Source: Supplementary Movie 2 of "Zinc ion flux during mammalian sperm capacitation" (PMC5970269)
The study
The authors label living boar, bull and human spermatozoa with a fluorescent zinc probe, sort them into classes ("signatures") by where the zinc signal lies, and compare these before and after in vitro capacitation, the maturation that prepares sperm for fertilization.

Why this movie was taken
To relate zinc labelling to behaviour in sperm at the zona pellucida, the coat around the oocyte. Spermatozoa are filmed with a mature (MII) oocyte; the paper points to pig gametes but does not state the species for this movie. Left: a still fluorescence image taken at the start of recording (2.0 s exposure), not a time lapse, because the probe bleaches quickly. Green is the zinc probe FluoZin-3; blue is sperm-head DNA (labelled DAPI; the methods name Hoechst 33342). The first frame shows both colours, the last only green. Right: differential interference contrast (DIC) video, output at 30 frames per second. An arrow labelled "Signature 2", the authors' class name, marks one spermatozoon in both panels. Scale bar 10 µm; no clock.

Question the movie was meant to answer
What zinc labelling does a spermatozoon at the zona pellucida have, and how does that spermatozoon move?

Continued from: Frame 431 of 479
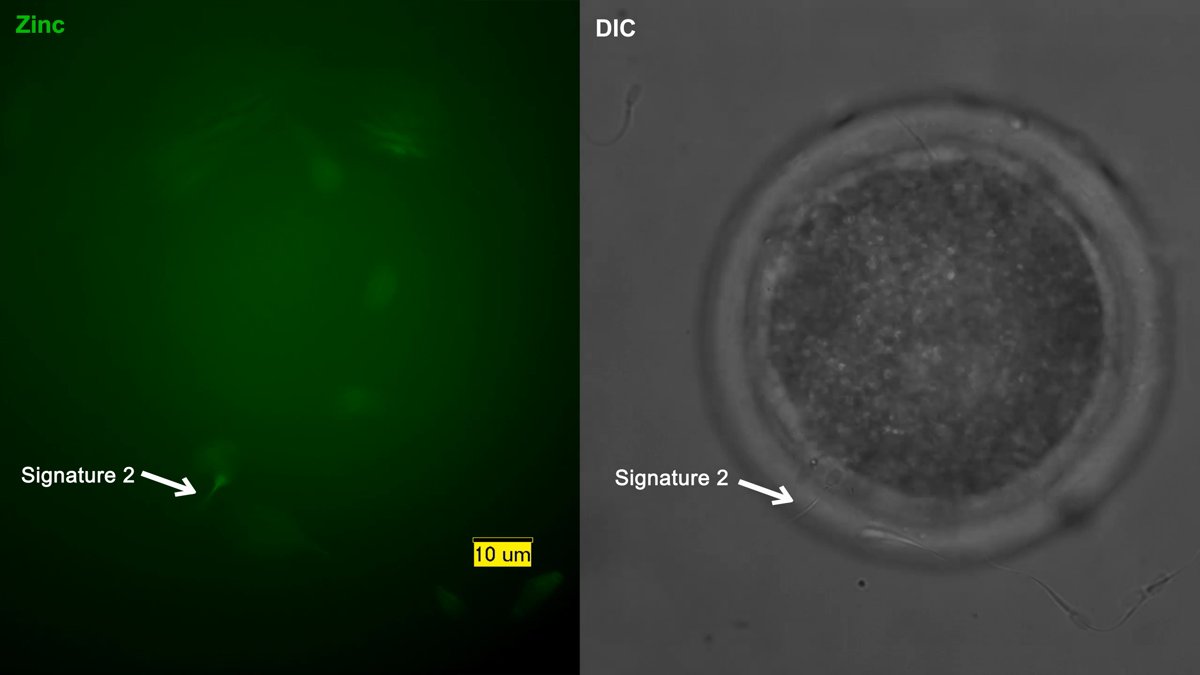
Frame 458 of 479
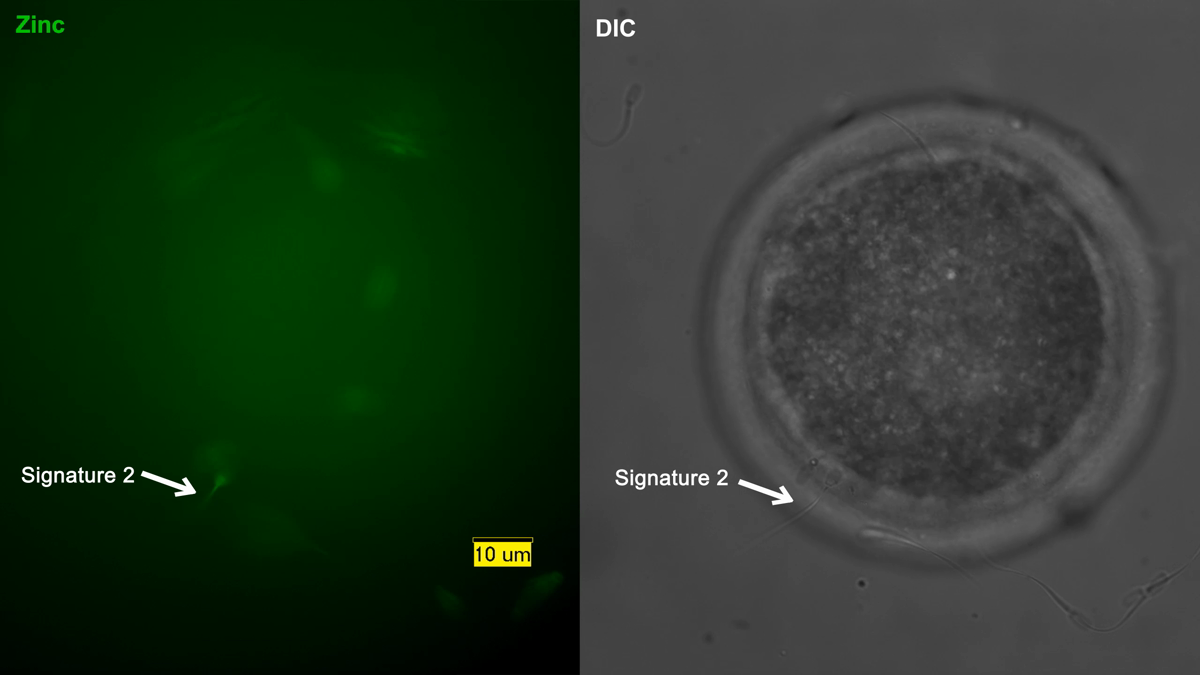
The attached spermatozoa resume their replayed beat over this roughly 0.9 s of playback. The marked head and its oval neighbour stay tethered at the zona, while the marked flagellum flips from side to side about eleven times and becomes traceable farther beyond the coat. Tails of other sperm near the zona and in the medium regain their outlines as image detail recovers, but those in the medium do not move.

Across the oocyte, the tail alternates between curved and straight and ends nearly straight, its inner end fixed. The same strokes followed the earlier restarts, so this pass adds no independent sample.

The Signature 2 sperm therefore combines head and probable midpiece zinc at the start of recording with stable tethering and an active flagellum. Zinc in these places did not stop it from beating, so a complete motility brake is not supported here. Whether retained zinc limits bend size is untested. Neither penetration nor release is visible.

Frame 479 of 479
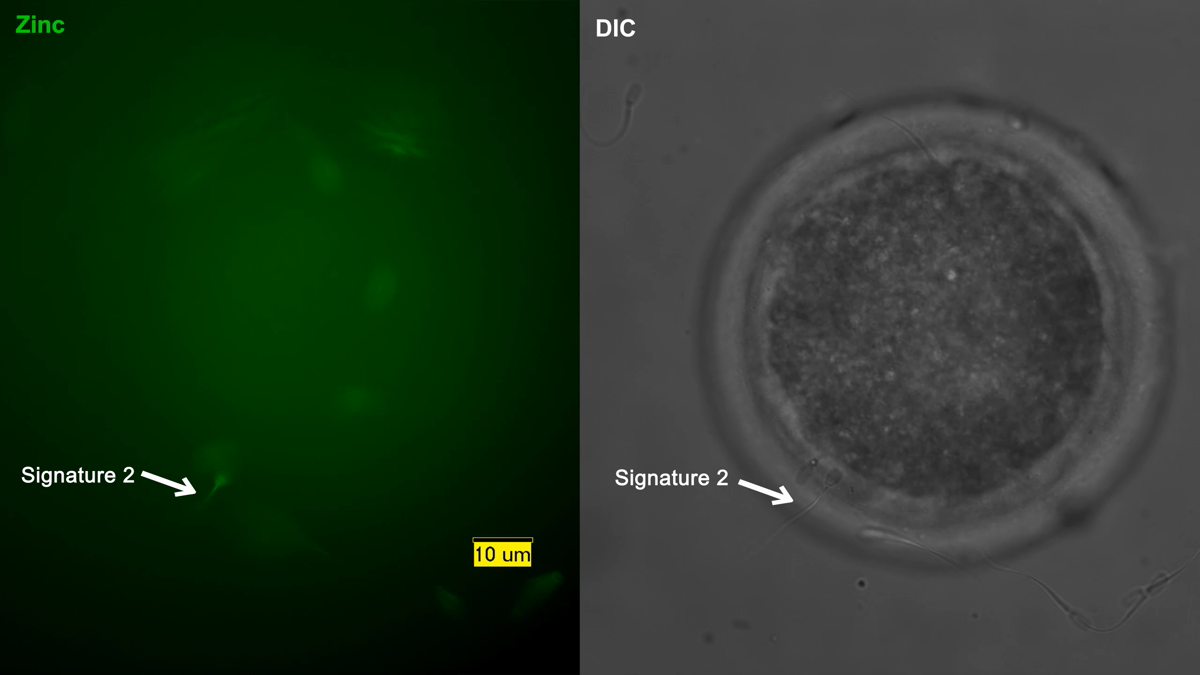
The attached spermatozoa are still beating when the movie ends. Through this last 0.7 s or so the marked head and its oval neighbour keep their places at the zona while the marked flagellum flips between straight and bowed about eight times. Across the oocyte, the other tail also reverses several times around a held inner end and begins its shift towards a curve. Both repeat the earlier passes. The oocyte's outline, zona and brightest granule hold steady, giving no sign of activation.

Taken together, the movie shows one sperm with zinc-probe signal in head and probable midpiece, held at the zona and beating quickly with shallow, mostly one-sided bends. That is compatible with a capacitating sperm bound to the coat, and with the link between Signature 2 and hyperactivation (PMC6321397), although the bends are too shallow and too poorly sampled to settle the class. One marked cell, one zinc still and about 2.9 s of DIC playback cannot show that zinc sets the movement, or separate zona binding from other sticking.

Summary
A spermatozoon must hold onto the zona pellucida and then drive through it, usually with a hyperactivated flagellum. High seminal zinc is thought to restrain that change, partly by blocking the proton channel Hv1, and Signature 2 is an early step of zinc loss that has been linked to hyperactivated motility (PMC6321397). Here a mature oocyte has several sperm on or near its zona. At the start of recording, the marked sperm carries FluoZin-3 signal over its head DNA and in an outward streak, probably the midpiece.

Its head neither advances nor detaches, while its tail beats almost throughout: the outer part flips between nearly straight and bowed, mostly to one side, every two or three frames and by roughly a head length (for example frames 142, 143 and 145, about 4.7–4.8 s). Across the oocyte, another sperm's outer tail also beats while its average posture drifts from straight (frame 115, about 3.8 s) to curved (frame 166, about 5.5 s). A third sperm along the coat trembles too; the free sperm are still. Restarts every 85–86 frames (about 3.0, 5.8, 8.6, 11.5 and 14.3 s), each returning the oocyte's granules to their opening pattern, show that one clip of about 2.9 s of playback is replayed. The granule pattern changes gradually within each pass, by organelle movement or focus drift; nothing clearly indicates activation.

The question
The movie answers partly. The labelling is reasonably clear: frame 1 places probe signal over the marked head's DNA, and frames 115 and 479 show the compact head spot and adjoining streak in FluoZin-3 alone, consistent with Signature 2. Assigning the streak to the midpiece is an inference.

The movement is also clear in kind. The sperm is tethered by its head and its flagellum beats actively, with about 30 reversals in roughly 2.2 s of each pass. This is a lower limit, because strokes change side within a frame or two and some frames show two tail positions. The one-sided bend fits hyperactivation, which the authors' description of zona-bound Signature 2 sperm reports. It looks shallower than in another of their films of a Signature 2 sperm away from an oocyte, so this view alone does not settle the class. No penetration is seen. One marked sperm, one zinc still and a short replayed clip cannot link zinc to motility, show zinc loss, or distinguish zona binding from other sticking.

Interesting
1. The beating sperm across the oocyte also has zinc signal over its head DNA and in a fainter streak along its tail. If this is Signature 2, the pattern accompanies active beating in more than one zona-associated cell. Moderate confidence in the overlap, low in the class, because it is blurred. Confocal zinc imaging with high-speed DIC of each sperm would test it.

2. A second head lies beside the marked one, with DNA but no equally compact zinc spot. Neighbours on one zona could differ in capacitation stage. Low confidence, because of focus and motion. Confocal stacks with simultaneous zinc and DNA imaging, plus a viability dye, would test it.

3. Fan-like FluoZin-3 streaks near the zona on the side opposite the marked sperm have only a diffuse DNA haze beneath them. They could be zinc-bearing midpieces or tails smeared by beating during the 2 s exposure. Low confidence. Millisecond zinc exposures synchronised with DIC, and a zinc chelator control, would test it.

4. By the scale bar, the ooplasm is about 60 µm wide and the head DNA about 3–4 µm long, roughly half the usual pig values. The shared factor suggests miscalibration more than unusual cells. Moderate confidence. A stage micrometer and confirmed species would settle it.

